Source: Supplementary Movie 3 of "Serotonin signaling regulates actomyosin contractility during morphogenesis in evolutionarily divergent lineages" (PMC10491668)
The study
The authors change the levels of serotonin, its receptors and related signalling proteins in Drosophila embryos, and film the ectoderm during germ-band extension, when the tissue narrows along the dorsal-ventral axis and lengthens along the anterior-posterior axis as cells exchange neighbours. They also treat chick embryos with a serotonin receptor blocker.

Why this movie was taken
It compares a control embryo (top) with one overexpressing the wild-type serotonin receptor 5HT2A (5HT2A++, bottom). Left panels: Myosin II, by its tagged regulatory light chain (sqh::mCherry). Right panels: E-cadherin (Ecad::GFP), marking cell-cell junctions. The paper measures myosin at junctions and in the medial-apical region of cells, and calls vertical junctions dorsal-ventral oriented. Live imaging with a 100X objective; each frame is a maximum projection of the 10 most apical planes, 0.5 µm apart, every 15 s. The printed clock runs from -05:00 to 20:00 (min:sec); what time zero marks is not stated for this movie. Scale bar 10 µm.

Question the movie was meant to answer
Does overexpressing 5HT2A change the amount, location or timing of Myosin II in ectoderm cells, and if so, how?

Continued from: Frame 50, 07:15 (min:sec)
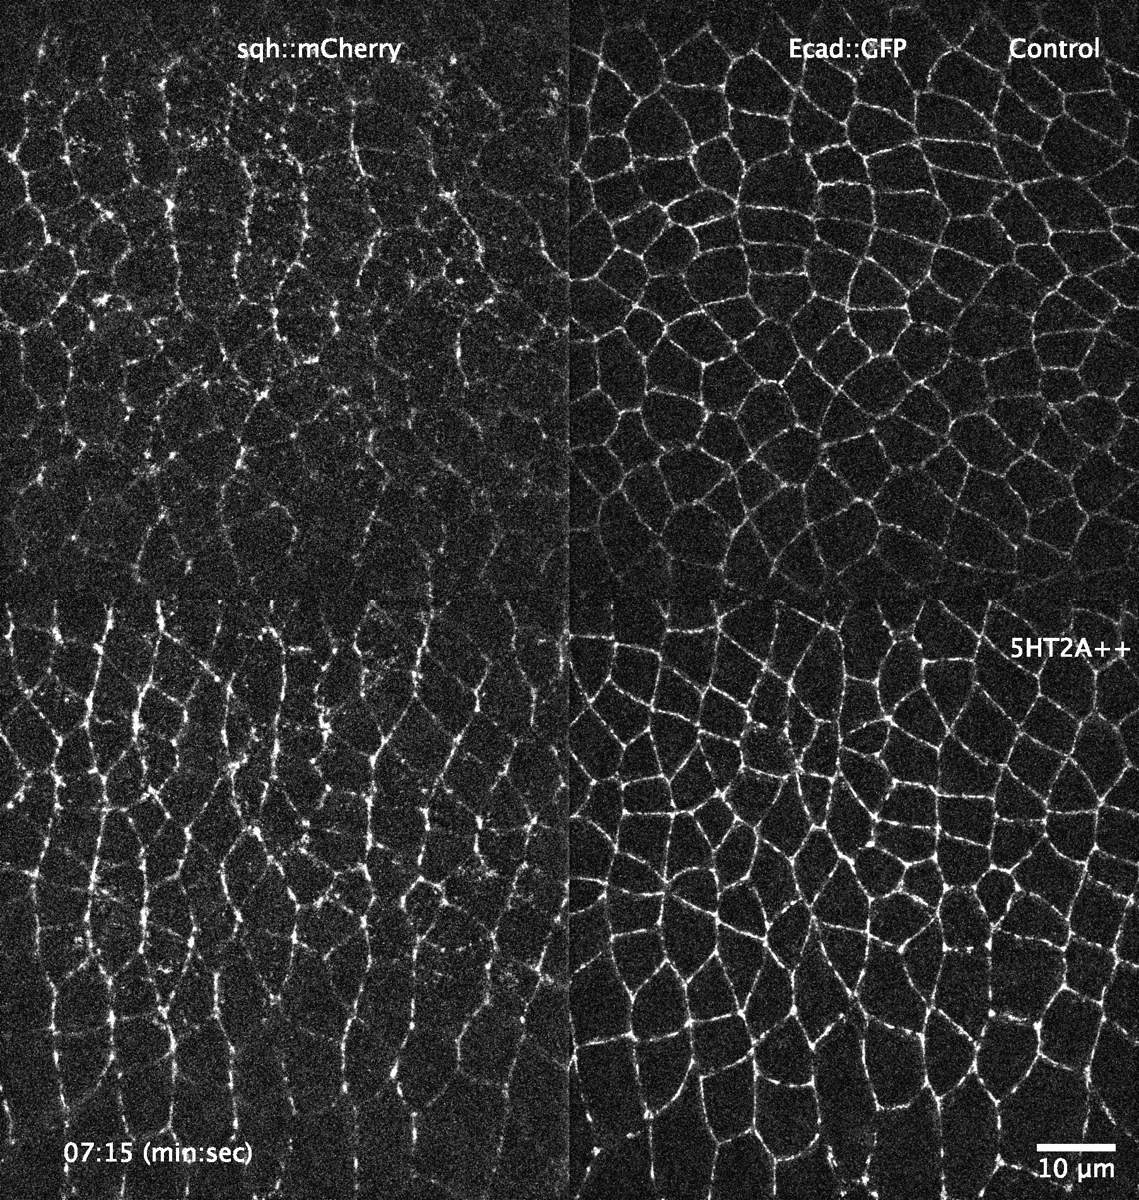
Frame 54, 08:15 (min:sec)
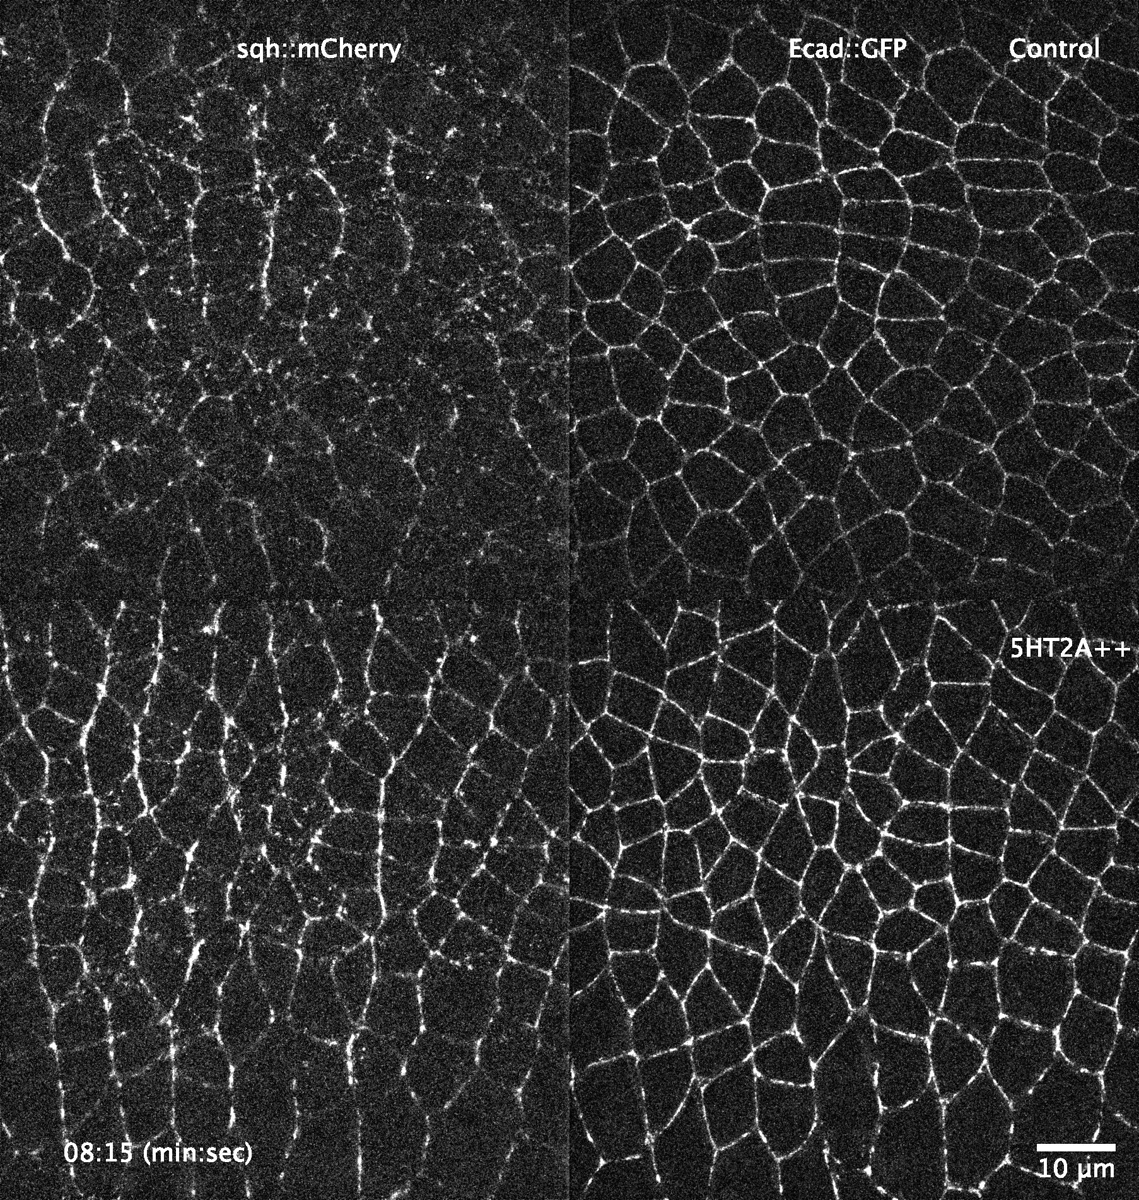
The 5HT2A++ ectoderm keeps its extra Myosin II on vertical junctions by renewing individual stretches of cable. One line through the middle of the sheet strengthened into a nearly straight, continuous cable several cells long, while parts of its neighbours thinned or broke. The straightness is consistent with shared tension, though tension is not measured here. Medial puncta regrouped over some compact apices but remained a smaller, patchier pool.

The control is concentrating myosin in fewer places. A few vertical lines flanking its stack of transversely long cells brightened or persisted, whereas much junctional signal elsewhere in the sheet gave way to faint contacts and small puncta. This probably reflects weaker or shorter-lived recruitment, widening the genotype difference, although focus could contribute.

The control moved about 4 µm along the anterior-posterior axis, whereas 5HT2A++ moved less than 1 µm along it and about 2 µm ventrally, so axial flow is slower in the sheet with more myosin. Even so, the transverse contact that opened in 5HT2A++ near 07:15 lengthened and a second one opened among the compact cells, so neighbour exchange is progressing there too.

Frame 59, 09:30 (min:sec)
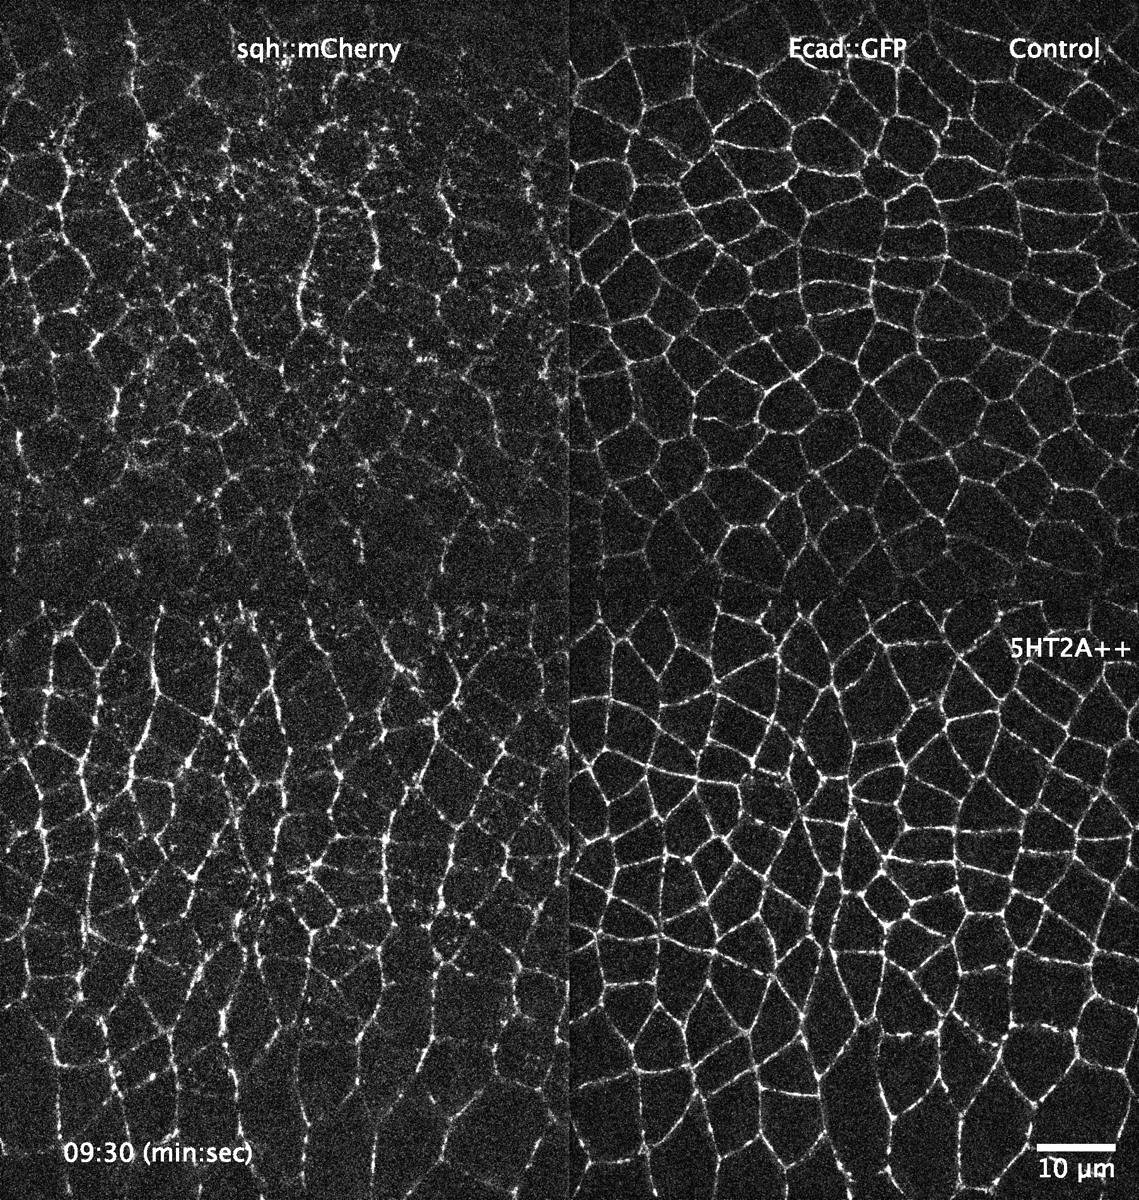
The 5HT2A++ ectoderm is going through another medial Myosin II pulse while its junctional excess persists. sqh::mCherry puncta gathered over a central group of compact apices by about 08:45, stayed prominent to 09:00, then thinned to small remnants by 09:30. In the same area, E-cadherin outlines narrow, wedge-shaped cells converging on shared vertices, one of them myosin-rich. In other work, medial flows toward junctions help shorten them; that may be happening here, but no flow can be followed.

The vertical cables remain, though individual stretches weakened and re-formed, and cables among the stretched cells look thinner than at 08:15. Oblique and some transverse contacts still carry fainter myosin.

The control also pulsed: puncta spread over apices beside its stack of transversely long cells around 09:00, while one flanking line faded, then partly recovered. One of its four-way vertices, which had stalled for several minutes, opened into a transverse contact, completing another exchange. Both genotypes therefore cycle myosin, which points to 5HT2A changing mainly how much junctions retain or recruit, with focus still a caveat.

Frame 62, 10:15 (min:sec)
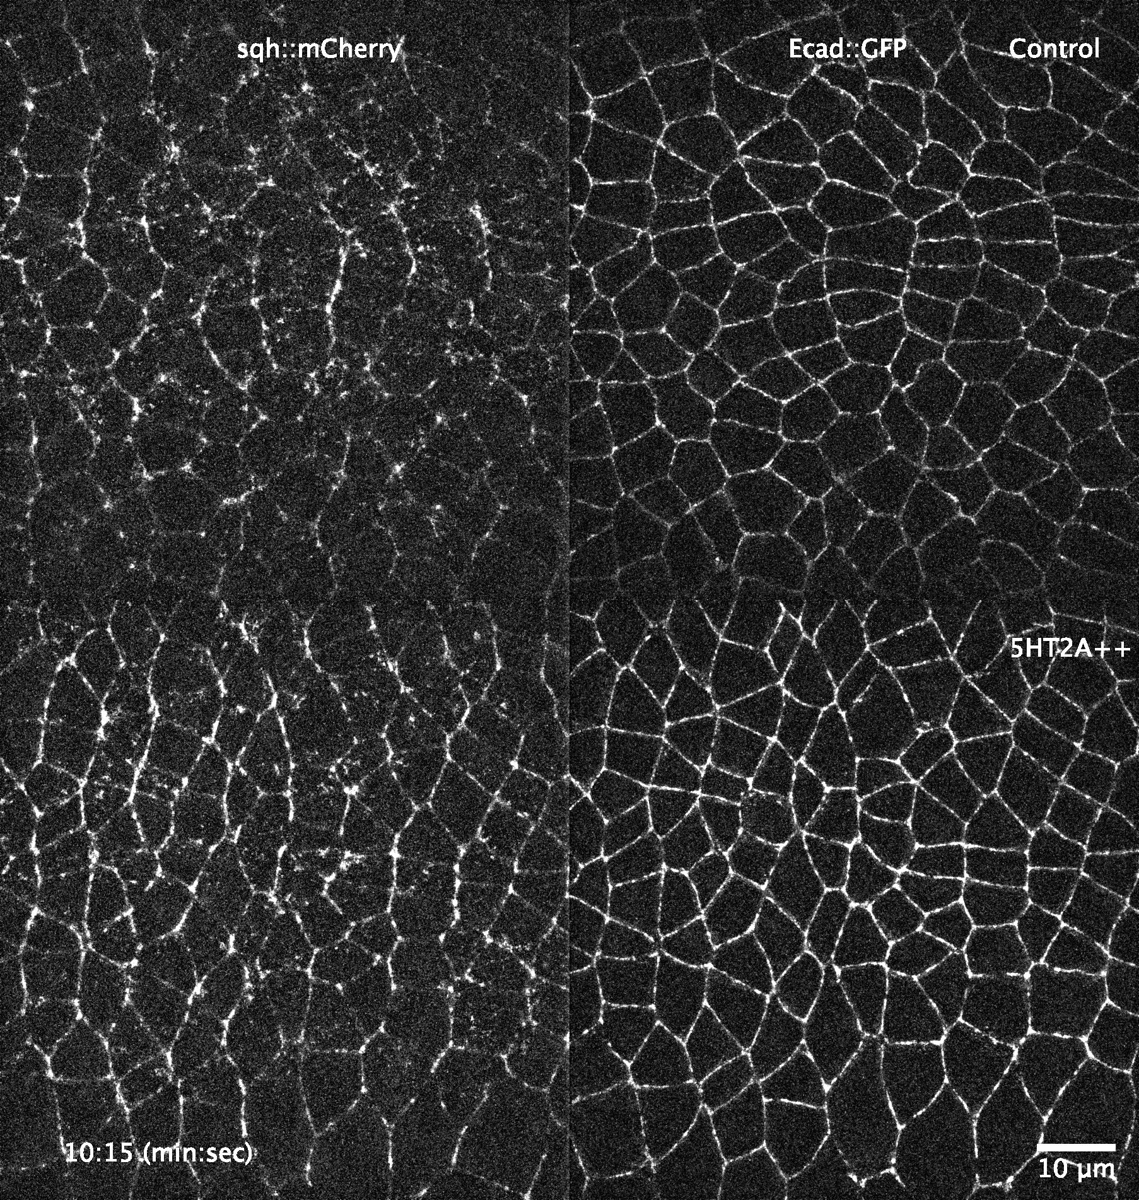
The 5HT2A++ ectoderm starts another round of medial Myosin II assembly while its junctional excess narrows slightly. After the central pulse thinned, sqh::mCherry puncta reappeared by 09:45 to 10:00 and now form patches over several compact apices, including cells between the cables. Over the same 45 s, some cables became thinner and more beaded, though others held or brightened. Myosin may be exchanging between the two pools, but independent turnover or focus would look similar. Vertical polarity persists, and junctions still carry more myosin than in the control.

In the control, one line flanking the stack of transversely long cells stays bright without clearly shortening, so high myosin there does not mean rapid shrinkage either. A transverse contact nearby brightened around 10:00, then faded.

The control sheet moved roughly 3 to 4 µm along the anterior-posterior axis against less than 1 µm in 5HT2A++. This could reflect faster germ-band flow or different staging or position; it does not measure intercalation. Both sheets did open a further transverse contact from a four-way vertex by about 10:00, so exchanges are completing in each.

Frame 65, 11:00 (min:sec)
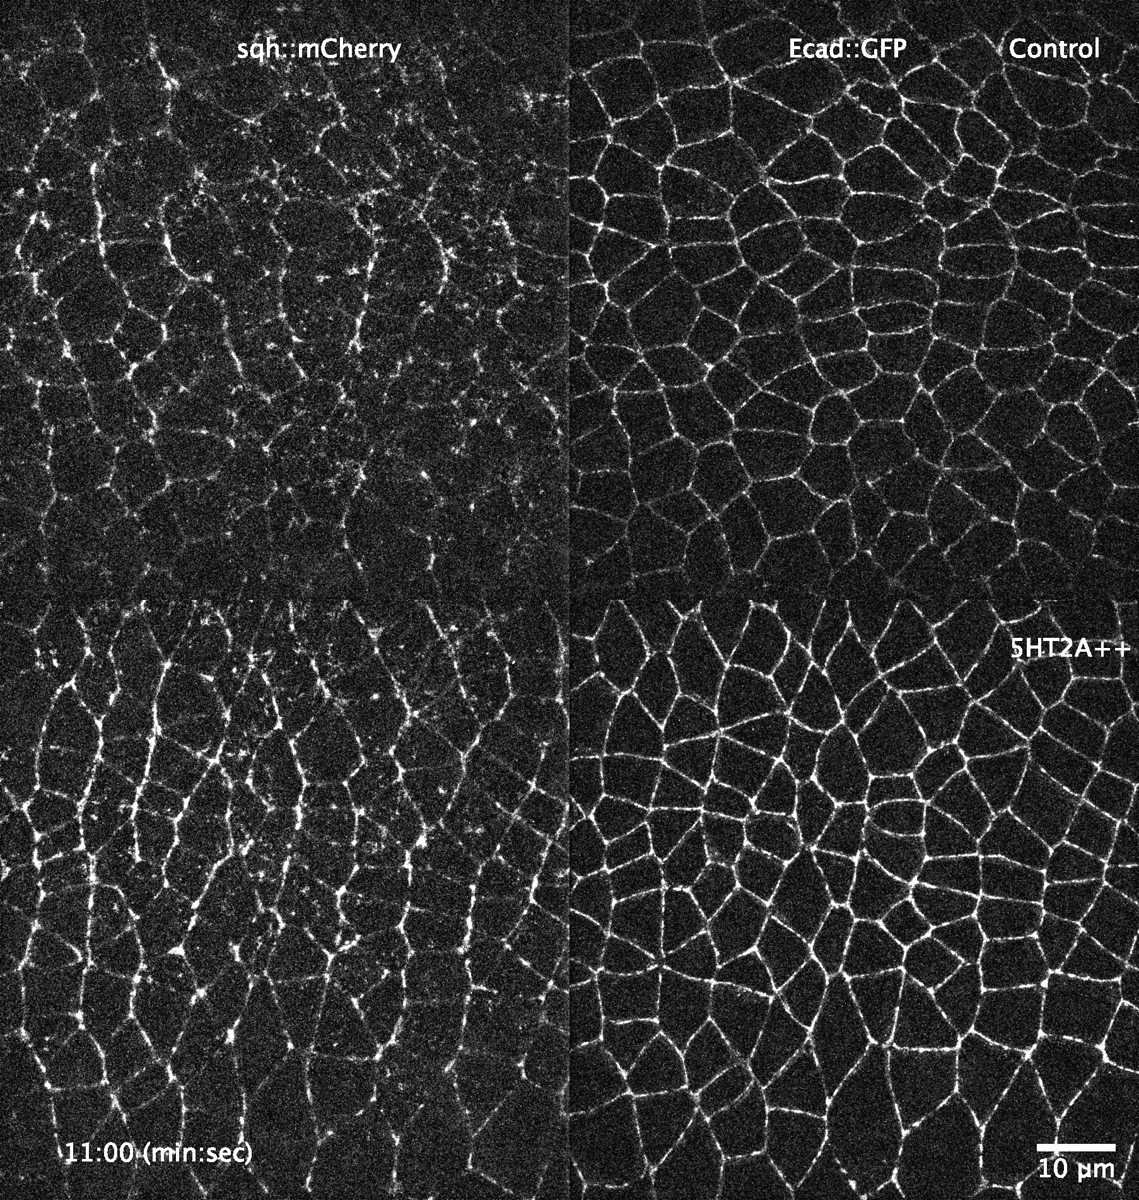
The 5HT2A++ ectoderm is leaving another medial Myosin II pulse and returning to a mainly junctional state. The sqh::mCherry patches between its cables thinned by 10:45, leaving small clusters in a few compact apices. Meanwhile, the vertical lines became more continuous across several cells, although some remain beaded. The narrowing noted at 10:15 was therefore brief. Myosin flowing from apex to junction could explain this sequence, but no cluster can be traced into a cable, so independent disassembly and recruitment remain possible. Fainter oblique and transverse junctions still outline some cells, suggesting that the extra recruitment is polarised but not exclusive.

The control is shifting which junctions it loads: the bright line beside its transversely long cells became thinner and broken by 11:00, while vertical lines elsewhere strengthened. Its junctional myosin is thus renewed too, but in fewer, more fragmented places. The control again moved further along the anterior-posterior axis than 5HT2A++, roughly 3 to 4 µm against 1 to 2 µm, so higher myosin does not coincide with faster displacement here.

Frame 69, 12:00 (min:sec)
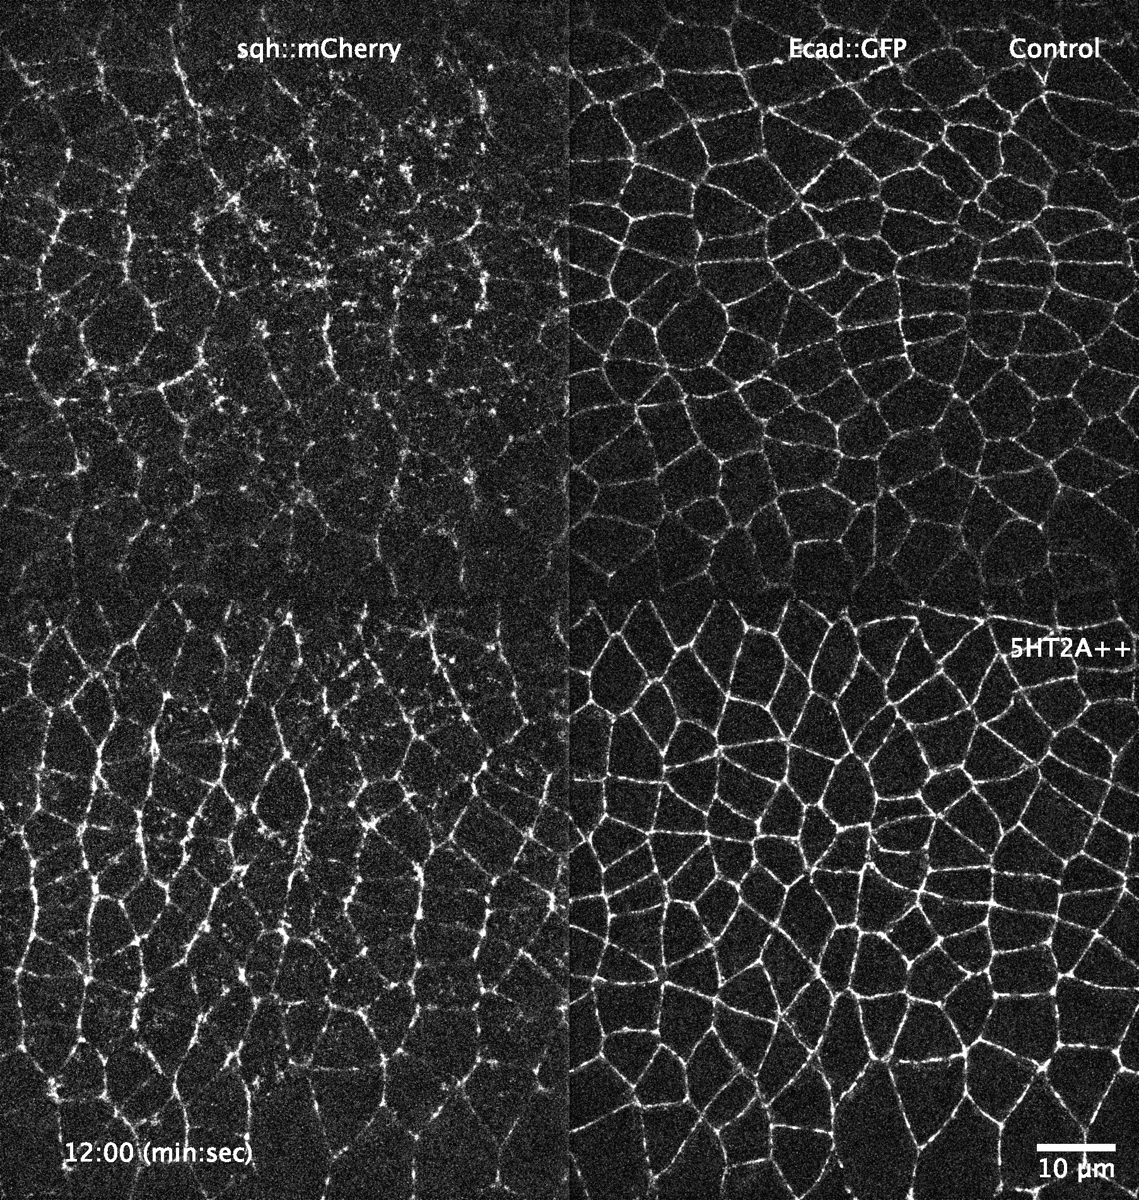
The control ectoderm is now in a medial-apical phase, while the 5HT2A++ sheet holds its junctional excess. From 11:30, sqh::mCherry clusters spread over a group of dorsal control apices and were prominent by 11:45 to 12:00, as long vertical lines nearby thinned or broke. One short vertical junction bordering this group loaded strongly and stayed bright, with clusters abutting one end. Medial flow could be feeding it, but no cluster can be traced into it. An oblique control contact also kept its myosin for about 45 s while tilting toward the transverse axis, so recruitment off the vertical axis can persist.

The 5HT2A++ cables kept spanning several cells despite uneven beading, and only smaller puncta regrouped, mostly dorsally by 12:00. Because the control pulse is at least as conspicuous, the extra receptor still seems to act mainly on junctional myosin.

The control again moved further along the anterior-posterior axis, about 4 µm against less than 1 µm. Yet 5HT2A++ cells are exchanging neighbours: two four-way vertices in the compact region, one held for several minutes, opened into transverse contacts between about 11:15 and 12:00.

